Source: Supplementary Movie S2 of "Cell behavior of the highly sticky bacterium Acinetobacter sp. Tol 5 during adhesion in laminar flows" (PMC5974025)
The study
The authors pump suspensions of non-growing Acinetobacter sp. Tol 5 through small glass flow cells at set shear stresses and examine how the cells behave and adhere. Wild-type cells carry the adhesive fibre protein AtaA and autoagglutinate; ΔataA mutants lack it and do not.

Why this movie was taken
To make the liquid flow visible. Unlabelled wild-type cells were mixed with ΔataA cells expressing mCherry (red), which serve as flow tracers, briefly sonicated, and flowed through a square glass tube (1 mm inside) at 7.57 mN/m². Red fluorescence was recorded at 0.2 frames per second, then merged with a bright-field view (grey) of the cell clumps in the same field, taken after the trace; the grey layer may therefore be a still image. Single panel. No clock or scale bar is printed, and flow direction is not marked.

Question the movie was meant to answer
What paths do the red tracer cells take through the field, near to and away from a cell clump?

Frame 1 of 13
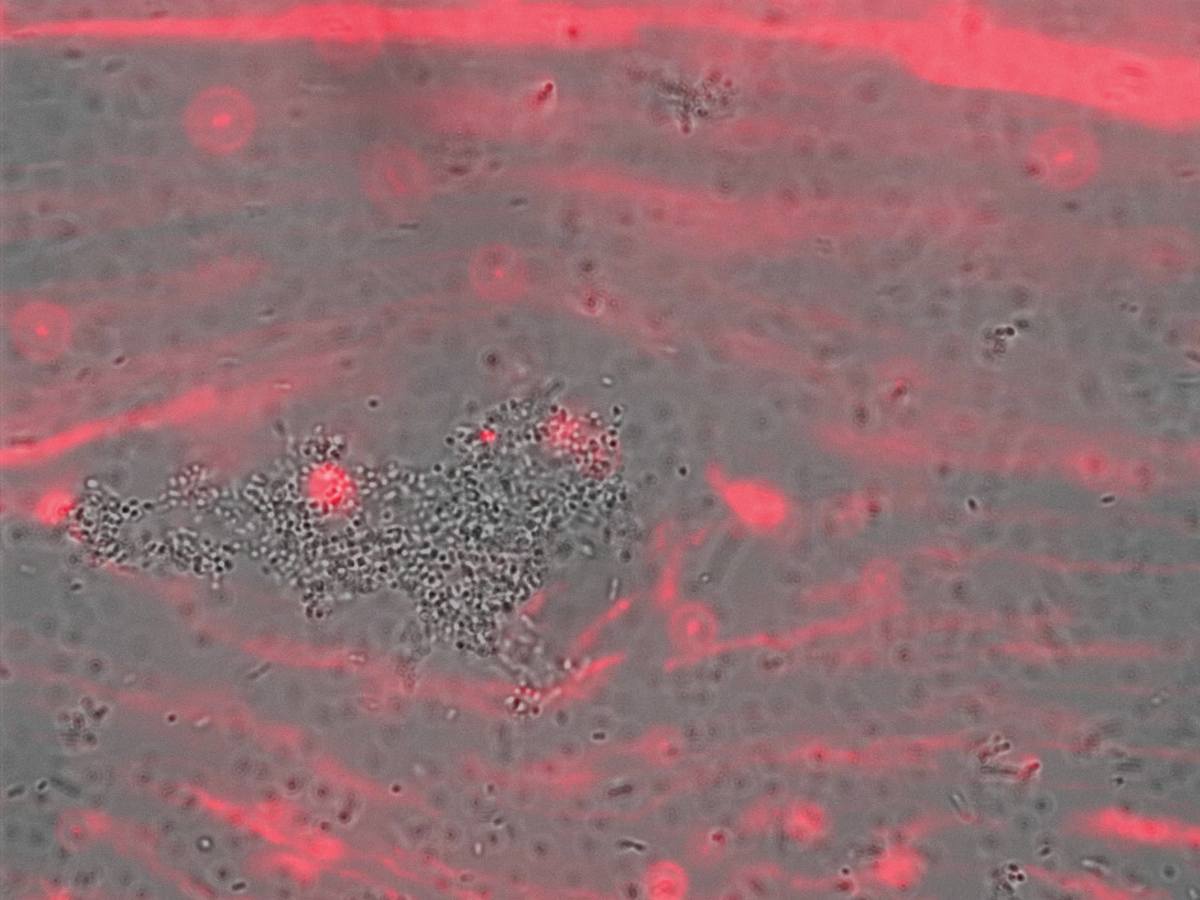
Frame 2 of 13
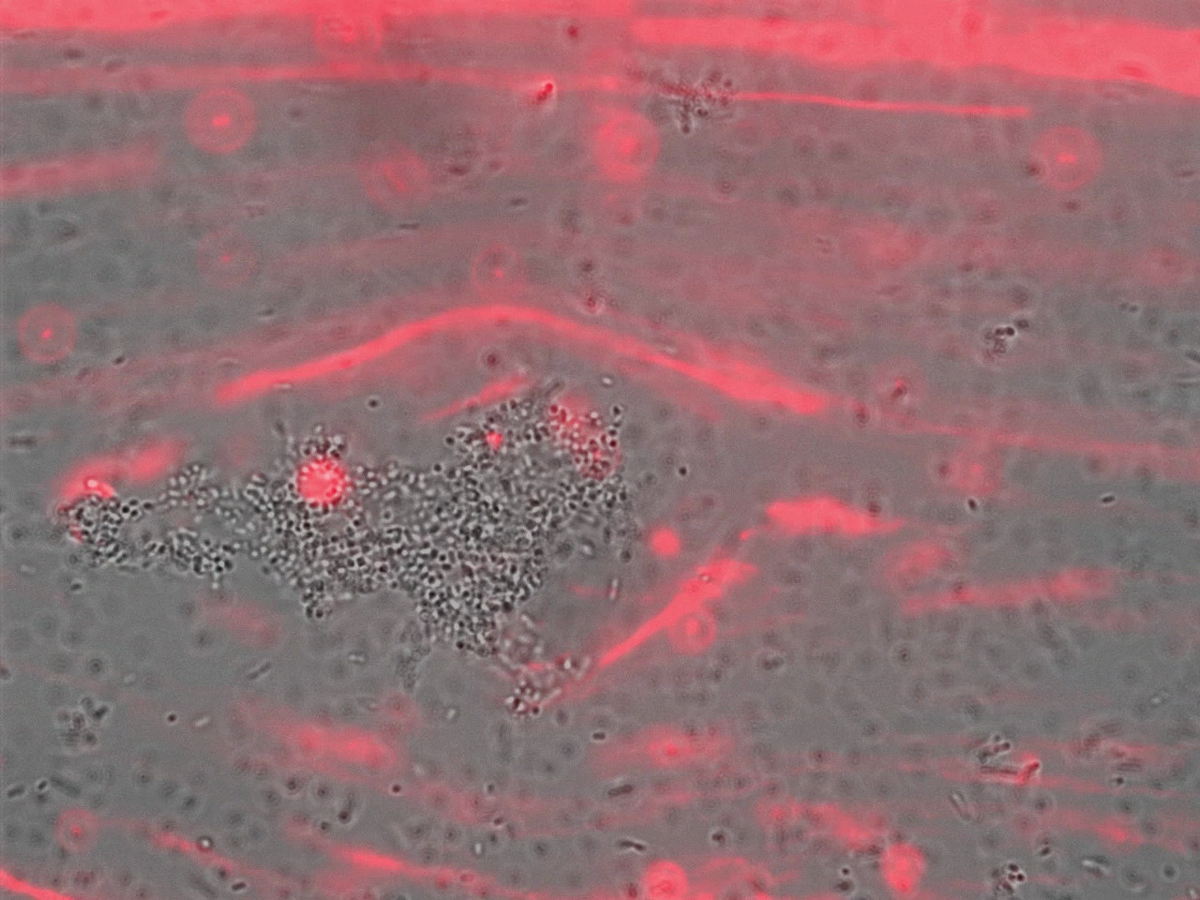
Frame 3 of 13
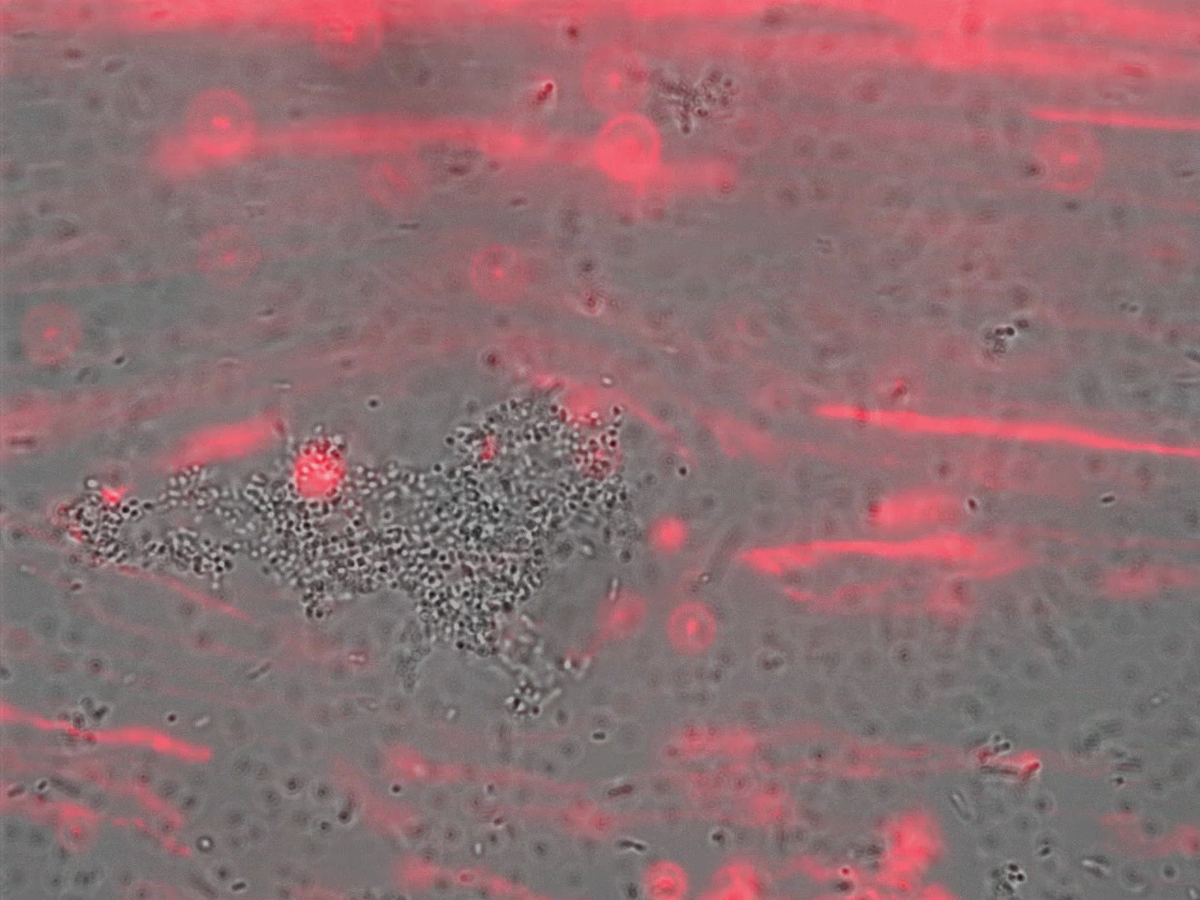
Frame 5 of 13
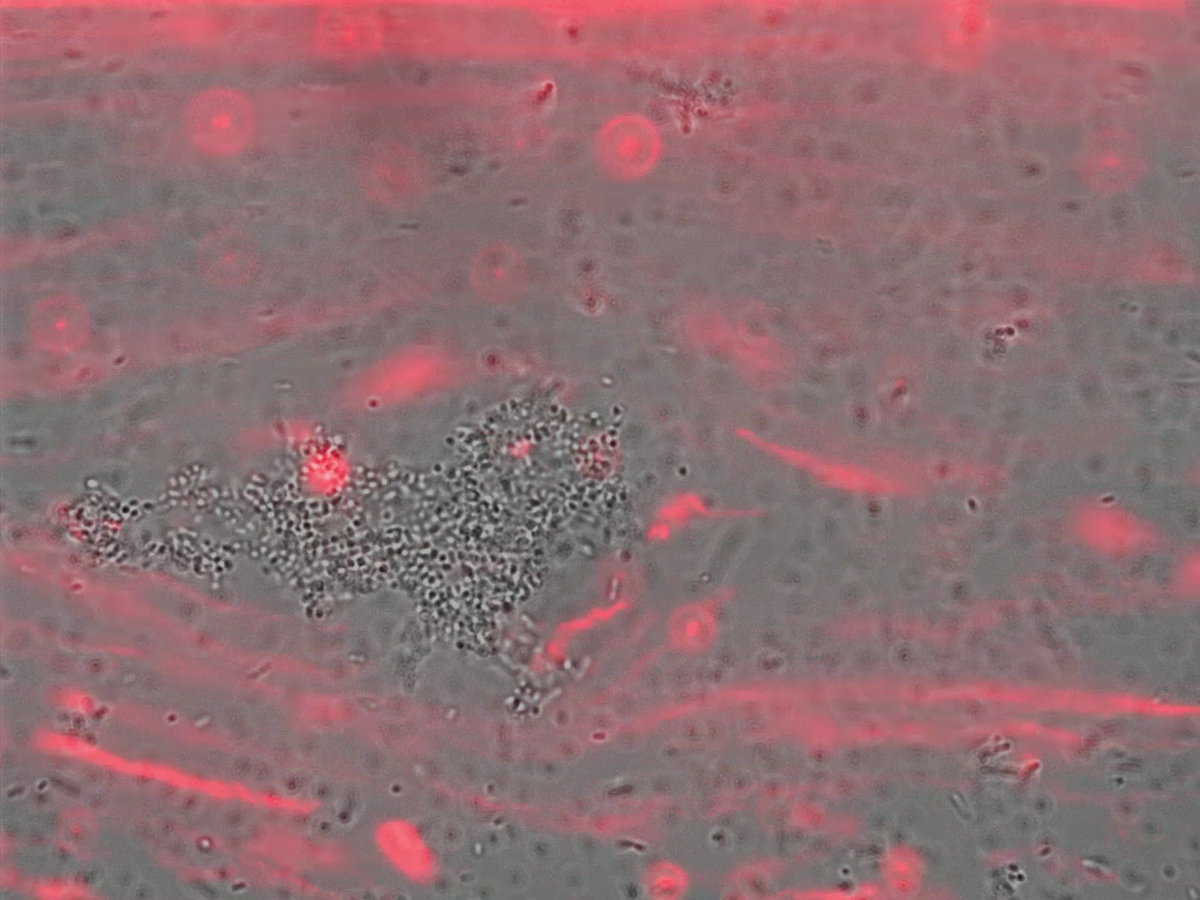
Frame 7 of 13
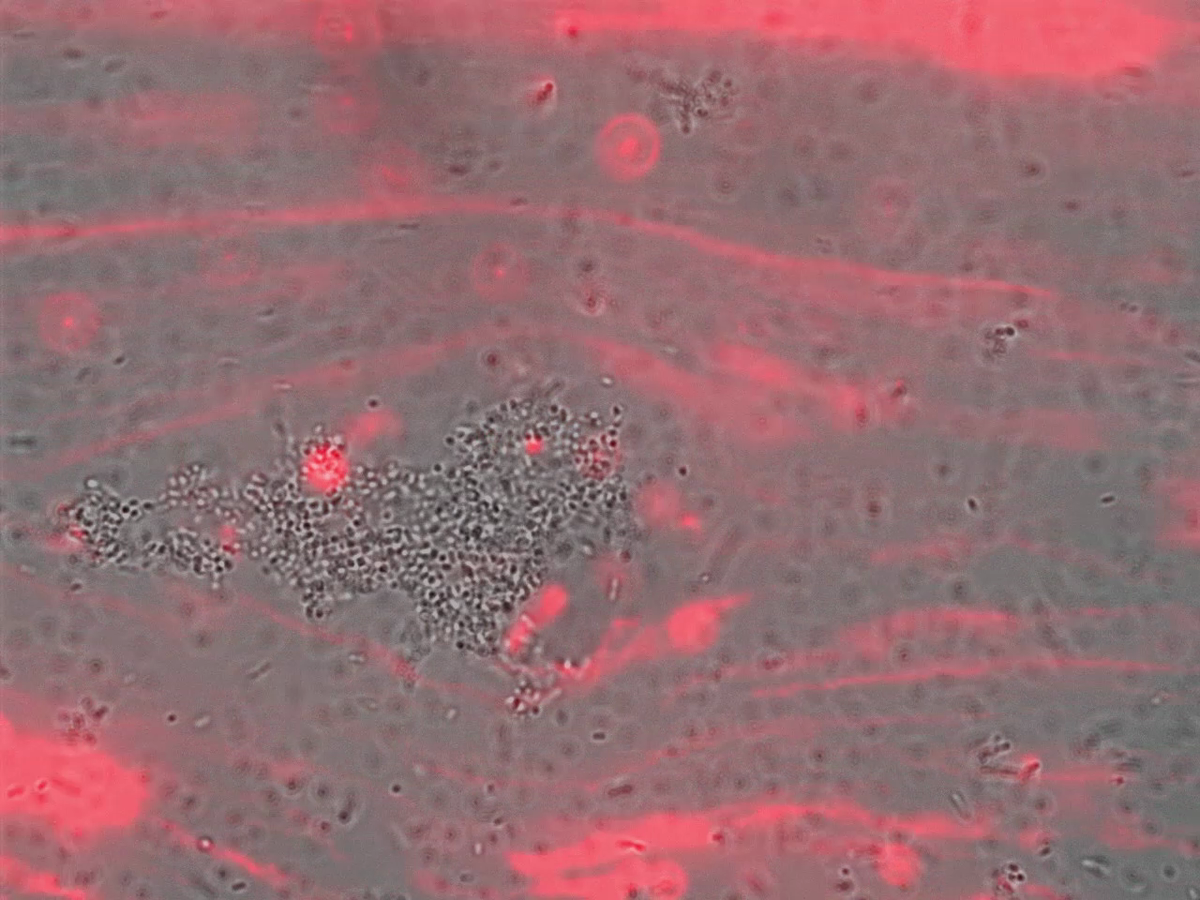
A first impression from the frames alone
A small, sharp mCherry spot creeps through the footprint of the dense clump body. Frames: the spot starts inside the broad end and moves slowly toward the rear. It is small and sharp in about frames 4-7, blurs in frame 8 and then appears to join a patch at the rear edge. Its steps seem larger in the later frames. Free tracers at the flanks travel many times farther per frame. The notes recorded the creep only as doubtful retention. Inference: a sharp image close to the plane of the clump cells fits slow seepage between AtaA-linked cells, or movement through a gap between clump and glass, better than fast flow high above. AtaA fibres are long and could leave liquid-filled spaces. If so, even the dense body is permeable, not only the neck.

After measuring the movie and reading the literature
A tracer cell creeps slowly across the clump
In one movie, one red non-sticky bacterium creeps in small irregular steps across the outline of a clump of sticky bacteria, in focus with the clump's cells and far too slowly for open flow, but nothing measured shows whether it passes between the cells or over them.

Depth decides this finding, and a widefield movie has none. What can be counted is one cell, in one clump, in one movie.

The spot is real. In the upper part of the clump's broad end one sharp red cell is present in all of frames 1-7. It moves 47 px rearward in six irregular steps of 8-22 px, one of them backward. It stands far above noise and is as compact as a cell fixed in the clump head. No other compact spot deep inside the outline moves and persists over frames; three appear once only. The grey layer is a single still. In frame 8 the spot is replaced by a disc nearly three times as wide, probably the same cell out of focus, but bright signals are clipped, so identity is not proven. The 'patch' it seems to join is a stationary cell that the disc passes.

Fast flow high above is out: a free cell one micrometre above bare glass should move some forty times faster (calculation; pixel size assumed). The rest is inference. Ring-shaped cells change size smoothly across the field (r = -0.93, n = 11), as on a tilted glass surface, and one lies under the clump's rear. The sharp spot is then a few micrometres off the glass, which argues against a clump-glass gap.

Three measurements go against, or fail to support, passage through the clump. Compact cells in open liquid just behind it take equally small steps (5-22 px). The track shows no preference for gaps in the still (mean percentiles 50 and 51). The disc's shape cannot say on which side of focus the cell went, because the comparison objects are clipped or mixed. I put a path between cells at about 30% and a sheltered surface path at about 45%; the rest is underside, clump rearrangement or mislinking.

The source paper uses this movie only to show flow turning behind the clump; Figures 1 and 3-7 and the supplement text show no tracer path or permeability. The other three movies carry no tracer. The nearest paper opened treats flow through made pores in aggregates. The searches found no track of a cell through an AtaA clump. The slow creep is seen; permeability of the dense body is untested. Confocal tracking would decide.

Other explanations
1. Creep over the clump's sheltered upper or rear surface, about 45%. For: lee spots in open liquid are as slow; track ignores gaps in the still. Against: none decisive. My first support from the disc's shape (centre-peaked, so on the far side of focus from the glass) did not hold: broad moving streaks are clipped and some open-liquid blobs are flat or shouldered, so the side of focus is undetermined.
2. Clump-glass gap, about 10%. Against: presumed glass cells here image as 50 px rings, the spot as about 15 px. For: one ring cell in the open field creeps too (x 42 to 76 px in 12 intervals). Depends on the ring plane being glass, not shown.
3. Cell carried by rearrangement of the clump, about 10%. For: the grey still cannot show clump motion. Against: a fixed red cell in the head and the ring under the rear stay in place.
4. Different cells appearing in turn, about 3% for frames 1-7; about 25% for the link from frame 7 to 8, where width nearly triples and clipped flux cannot settle identity.
5. Drift, noise, merge or compression artefact, below 2%. The broken look in frames 3-5 is probably grey texture in the merge.
6. Fast flow high above, below 2%.

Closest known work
Nearest opened: PMC11036798 (passages). Same: flow through pores of microbial aggregates, with PIV; it says biofilms and flocs may support interstitial flow and cites de Beer 1994 'Liquid flow in heterogeneous biofilms' and Tsou 2002 'Advective flow and floc permeability' (neither opened). Differs: made channels in agarose discs, no AtaA, no single bacterium followed. Left as new: only one slow, in-focus cell track across an AtaA clump's outline.
PMC4538384 (passages): sheared Pseudomonas flocs with embedded beads; shows deformation, not seepage.
PMC12459662 (passages): composition of Tol 5 aggregates; nothing found on flow.
PMC4688346 (opening of abstract only): matrix non-producers infiltrate a Salmonella biofilm.
PMC5974025 is the source.

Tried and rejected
Came out against or failed: slow speed as proof of an inside path (lee spots as slow); track following gaps (percentiles 50 and 51); disc shape as evidence for the side of focus (clipped and mixed controls); flux as proof of identity (clipping); larger later steps; a second multi-frame moving compact spot deep in the body (none); repeat in other movies (no tracers).
Rejected artefacts: grey drift, noise, chance linking in frames 1-7.
Other objects: a second fuzzy object over the rear in frames 1-3 is separate and brighter. A spot in the lower lobe rests near (520,607) in frames 11-13: retention, not transit. Some ring centroids vary by about 4 px SD because tracers cross them.

